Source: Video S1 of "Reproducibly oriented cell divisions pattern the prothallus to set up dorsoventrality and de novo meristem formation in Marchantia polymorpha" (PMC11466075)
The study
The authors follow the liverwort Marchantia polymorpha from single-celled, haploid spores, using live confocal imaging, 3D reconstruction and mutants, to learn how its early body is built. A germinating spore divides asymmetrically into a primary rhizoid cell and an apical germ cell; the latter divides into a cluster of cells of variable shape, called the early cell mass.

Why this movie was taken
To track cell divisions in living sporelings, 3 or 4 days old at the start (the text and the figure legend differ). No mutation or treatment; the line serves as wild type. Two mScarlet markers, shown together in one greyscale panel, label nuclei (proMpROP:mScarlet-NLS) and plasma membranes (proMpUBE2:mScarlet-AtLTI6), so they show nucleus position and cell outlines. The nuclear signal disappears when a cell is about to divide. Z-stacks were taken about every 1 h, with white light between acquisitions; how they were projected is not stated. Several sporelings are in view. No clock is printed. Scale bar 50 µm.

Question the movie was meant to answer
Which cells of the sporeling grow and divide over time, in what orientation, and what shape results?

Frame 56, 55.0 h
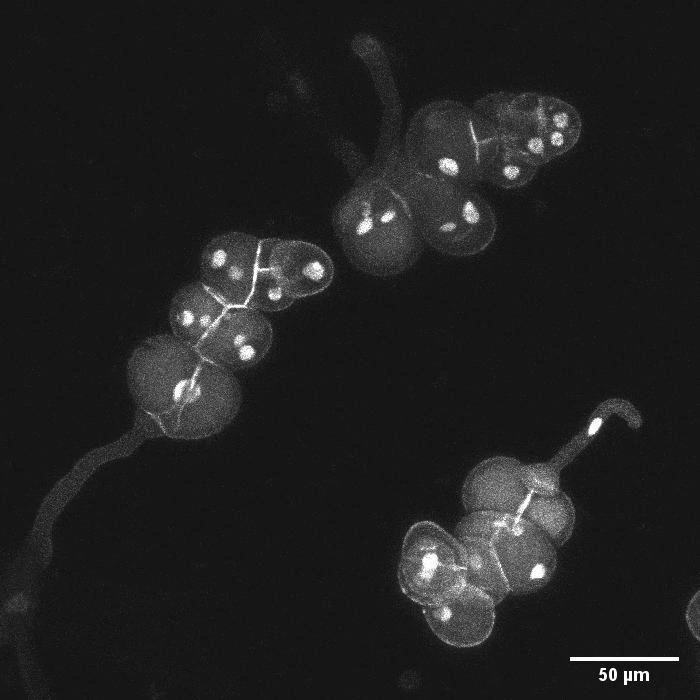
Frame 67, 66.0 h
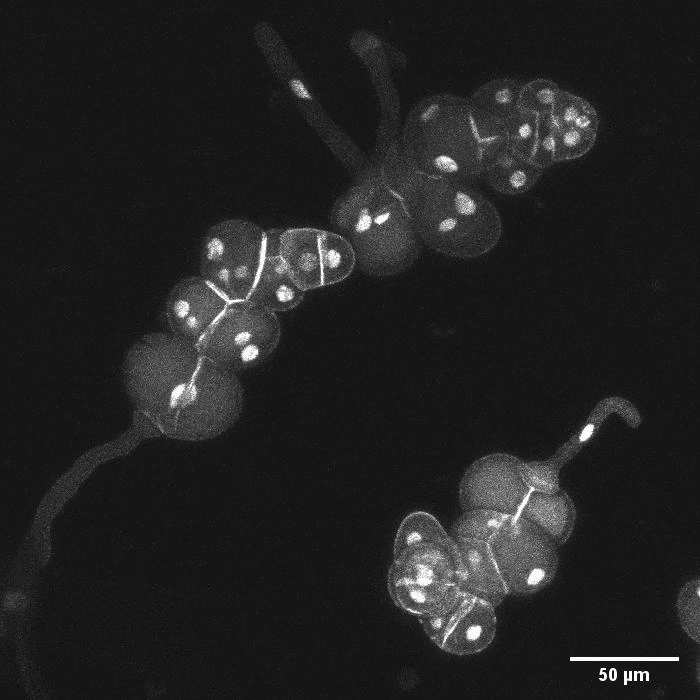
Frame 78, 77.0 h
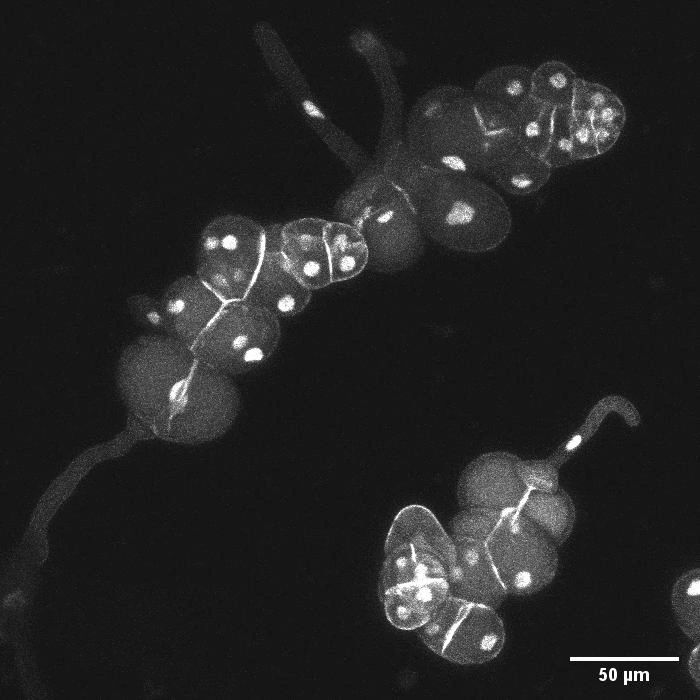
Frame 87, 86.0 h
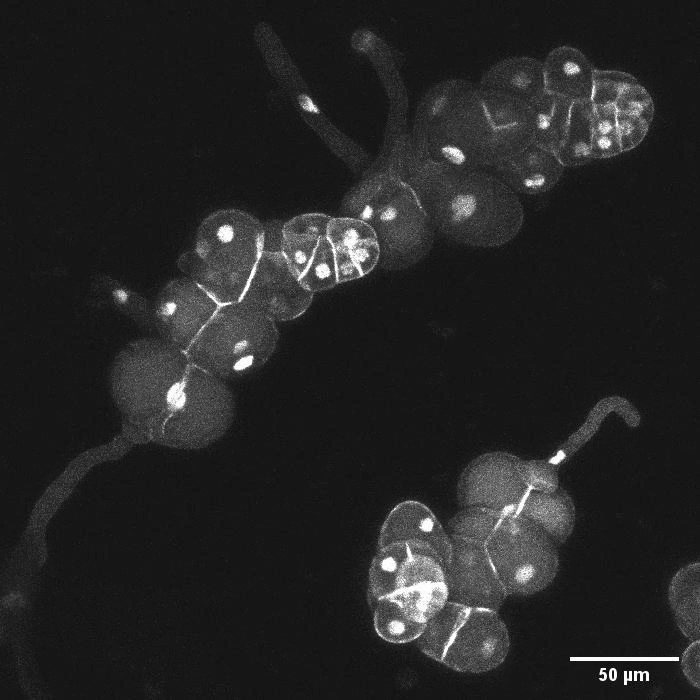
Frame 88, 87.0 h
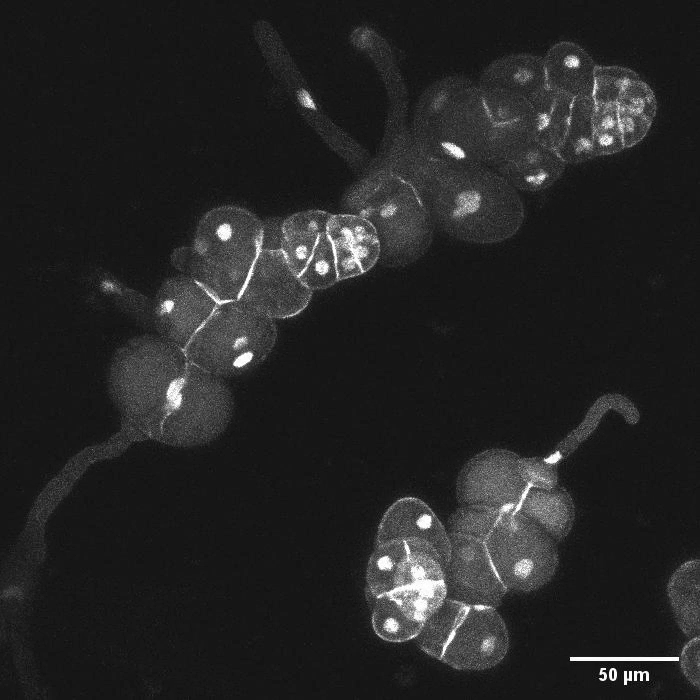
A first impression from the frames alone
A rhizoid nucleus travels back to the cell base long after the tube stops growing. Frames: from about 47 h the single elongated nucleus leaves its place near the bend and moves steadily toward the body, reaching the neck by 86-87 h, while the tube outline barely changes. It then looks smaller and irregular. Known: in many tip-growing cells the nucleus follows the growing tip. A slow, directed return in a static tube is not explained by the background. Inference: the nucleus could be following cytoplasm withdrawn from an ageing rhizoid, shifting cytoskeletal polarity, or being pushed by a growing vacuole. The upper plant's newer rhizoid nucleus also retreated but later turned outward, so this is not a fixed programme.

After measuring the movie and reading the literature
A liverwort rooting-cell nucleus retreats after growth stops
In one of four rooting hairs followed in young liverworts, the nucleus stayed about 20 micrometres behind the tip for about a day after the hair stopped growing, then moved unevenly back along the unchanged tube to its base over about 40 hours.

What is missing comes first. One rhizoid of four followed in Video S1 made the full return; a second retreated in part and reversed; two did not. No label shows cytoskeleton, vacuole or cytoplasm, depth was not measured, and there is no unimaged control. The cause is therefore untested.

A liverwort spore makes a long rooting cell, the primary rhizoid, which grows at its tip. In the lower-right sporeling this cell stops lengthening at about 18-20 h, at about 48 µm, and changes by only 1-2 µm after that. The nucleus then held station 20.5 ± 0.8 µm behind the tip for about 27 h, with as many steps forward as back. From about 47 h it moved toward the body and reached the neck, 50 µm from the tip, at 87 h. The first reader called this steady; it included a partial return at 54-58 h, slow progress at 60-73 h, and then a run three to five and a half times faster. Tube shift was at most 2.5 µm and tube and nucleus stay sharp, so drift does not explain it. The nucleus shrank in projection before and at the neck, for reasons I cannot separate.

One measurement speaks against a simple link to arrest. At 10-16 h, while the tube still grew, the nucleus also fell back, from 13 to about 22 µm behind the tip, about 6 µm of it real basal movement. It was a shorter excursion at a similar pace to the final run.

In the upper plant's newer rhizoid the nucleus went from about 62 to 34 µm from the base between 37 and 82 h, then turned outward. Part of that path is dim, and I could not show that its tip had stopped.

In Video S6, nuclei of fast-growing rhizoids lie toward the tip, by eye. One old, static rhizoid has a basal nucleus from the first frame, then collapses. That is a possible end state, not a filmed retreat; the Video S1 cell does not collapse.

I found nothing on rhizoid nuclear movement in the passages of the source paper that I read, and Figure 1 crops to another sporeling. In root hairs, the nucleus follows the growing tip, and once growth ends it disengages and moves to a random position. The simplest reading is that this liverwort rhizoid behaved likewise. What is left as new is the day-long delay and the net run to the base, in one cell, which cannot tell a directed return from wandering. Following nuclei in 3D in many arrested rhizoids would show whether the base is a preferred end point.

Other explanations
1) Directed, active return to the base in arrested rhizoids, perhaps before death. For: net 28 µm travel ending at the neck; 1 mmc7 rhizoid with a basal nucleus before breakdown. Against: 1 of 4 only; pauses and partial return; reversal in the upper rhizoid; similar-speed excursion during growth; no collapse in Video S1. About 12%.
2) Ordinary large back-and-forth nuclear movement, unrelated to arrest. For: the 10-16 h excursion during growth and the reversal at 82 h. Against: 27 h of stability and a much longer final run. About 15%.
3) Vacuole push or withdrawal of cytoplasm. Distal tube signal rises slightly (about 61 to 67) and basal signal dips to about 59 then recovers. Not emptying of the tip, but the marker reports neither vacuole nor cytoplasm reliably. About 10%, and compatible with the main explanation.
4) Stress from repeated imaging: no unimaged control; about 5%.
5) Projection, tilt or drift: shift at most 2.5 µm, outline and nucleus stay bright and sharp in this tube; depth was not measured. Under 3% for the lower-right rhizoid; higher for the upper one.

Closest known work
Nearest, opened: PMC3982112, a review: the nucleus keeps a constant distance from the growing root-hair tip, then at the end of tip growth disengages and moves to a random location (citing Sieberer and Emons 2000). Same: tip-following, then release after growth. Left as new: a haploid liverwort rhizoid, a delay of about a day, and a net run to the base, all in 1 cell.
PMC11178823 (opened): Arabidopsis root-hair nuclei go backward at times during growth; remarks that dynamics after arrest may depend on stiffness.
PMC13596882 (opened): nuclear steps before root-hair growth stops; no retreat in the passages read.
PMC8177534 (opened): Marchantia rhizoid microtubules; nothing on nuclei in the passages returned.
PMC13373866 (opened): Marchantia rhizoid nuclear calcium, not movement, in the passages read.
PMC9272829 (abstract only): rhizoid growth direction.

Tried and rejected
First threshold window cut off the upper tube and lost the nucleus; replaced by checks. Nuclei of the other three Video S1 rhizoids were checked: two give no retreat. Upper-rhizoid tip could not be followed past the traced line, so its arrest is unproven, and its automatic position failed at 52-64 h when dim. Nucleus-to-tip distance in mmc7 was judged by eye only. Final nuclear shrinkage was first put down to the neck alone; area had already fallen before the neck. Nine literature searches found no report of retreat in a liverwort rhizoid; the search is limited to titles and abstracts of open papers.

